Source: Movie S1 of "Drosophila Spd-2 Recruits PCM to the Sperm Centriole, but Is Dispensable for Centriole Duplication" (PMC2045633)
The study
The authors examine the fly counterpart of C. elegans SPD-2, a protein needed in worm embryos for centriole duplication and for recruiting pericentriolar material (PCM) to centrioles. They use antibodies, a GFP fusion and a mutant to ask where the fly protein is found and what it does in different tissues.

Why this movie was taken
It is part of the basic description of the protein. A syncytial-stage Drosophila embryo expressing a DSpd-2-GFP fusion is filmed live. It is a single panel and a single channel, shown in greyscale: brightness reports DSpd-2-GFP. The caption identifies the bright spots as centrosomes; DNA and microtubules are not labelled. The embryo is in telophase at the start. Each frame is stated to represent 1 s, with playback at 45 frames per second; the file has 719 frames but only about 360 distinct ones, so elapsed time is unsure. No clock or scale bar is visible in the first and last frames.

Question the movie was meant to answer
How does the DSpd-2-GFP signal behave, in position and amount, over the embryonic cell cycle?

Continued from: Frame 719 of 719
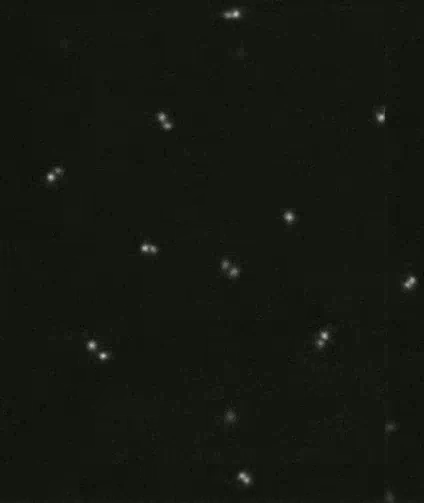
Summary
The embryo's nuclei share one cytoplasm and divide nearly together, each relying on two centrosomes to become spindle poles. The embryo opens in telophase, with DSpd-2-GFP on newly split or still overlapping centrosomes (frame 1). Sisters separate around each nucleus, probably pulled by dynein and cortical forces (PMC3069073). By about frame 151 the leaders slow, laggards catch up, and most spacings plateau around frames 269–331 while pairs drift together. Poles part again from about frame 373, most coordinatedly by 443, which fits spindle assembly, then slow by 533. Between 533 and 623 they lengthen together by 30–40%, probably anaphase B, and their foci begin to double. Elongation stops near frame 635, and by 713 most poles in view hold two centrosomes, the state in which the movie began. Stages are inferred, since DNA and microtubules are unlabelled. This cycle took roughly 6 minutes if only distinct frames count as 1 s, or 12 if all do; published cycles last 9–10 minutes up to the blastoderm and longer afterwards (PMC3616919), so 12 is more plausible. The quarter-turn at frame 719 is an image fault.

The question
The movie answers partly. For position the answer is clear: DSpd-2-GFP stays concentrated on centrosomes through separation (frames 1–249), plateau (269–331), pole elongation (443–623) and splitting (623–717), and both sisters carry it once resolved. It never visibly spreads along spindles or disappears from all poles together. For amount the answer is weaker, but the signal is not constant. Whole-spot signal in the best-resolved centrosomes rises by about a quarter between frame 99 and about 151–200, although the cytoplasm is dimming, so modest recruitment during separation is likely. It stays about a tenth above the starting value through the plateau, then falls by nearly half by 533 without the foci becoming less sharp. That fall is too general for focus alone; the cytoplasm dims smoothly throughout, so bleaching may explain much of it and net loss cannot be excluded. The pattern agrees with later work, in which Spd-2-GFP peaks in mid to late S phase and declines before nuclear envelope breakdown (PMC9156973). After 560, splitting and focus make amounts unreadable. The movie tests neither turnover nor function.

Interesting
First, late-starting pairs catch up with leaders, then most spacings plateau (frames 125–291). Separation may be limited by nuclear geometry rather than time. I am moderately confident, as tilt distorts distances. Imaging the nuclear envelope in 3D, and altering nuclear size or dynein activity, would test this.

Second, foci start doubling while the poles are still moving apart (from about 573), with no single direction relative to the spindle. Centriole disengagement may be triggered at mitotic exit, with DSpd-2 held close to each centriole. I am confident of the doubling, less of its timing, because refocusing can sharpen it. A centriole marker with a histone marker, in 3D, would time it; photobleaching one sister would test exchange.

Third, early separation is uneven between nuclei, reaching half its plateau spacing anywhere from frame 57 to 169 in seven pairs, yet the late elongation is half complete between frames 577 and 595 in all five followed. Shared mitotic signals may synchronise anaphase despite differing centrosome positions. I am moderately confident, having only five nuclei. A Cdk1 activity sensor imaged with centrosomes across more nuclei would test it.

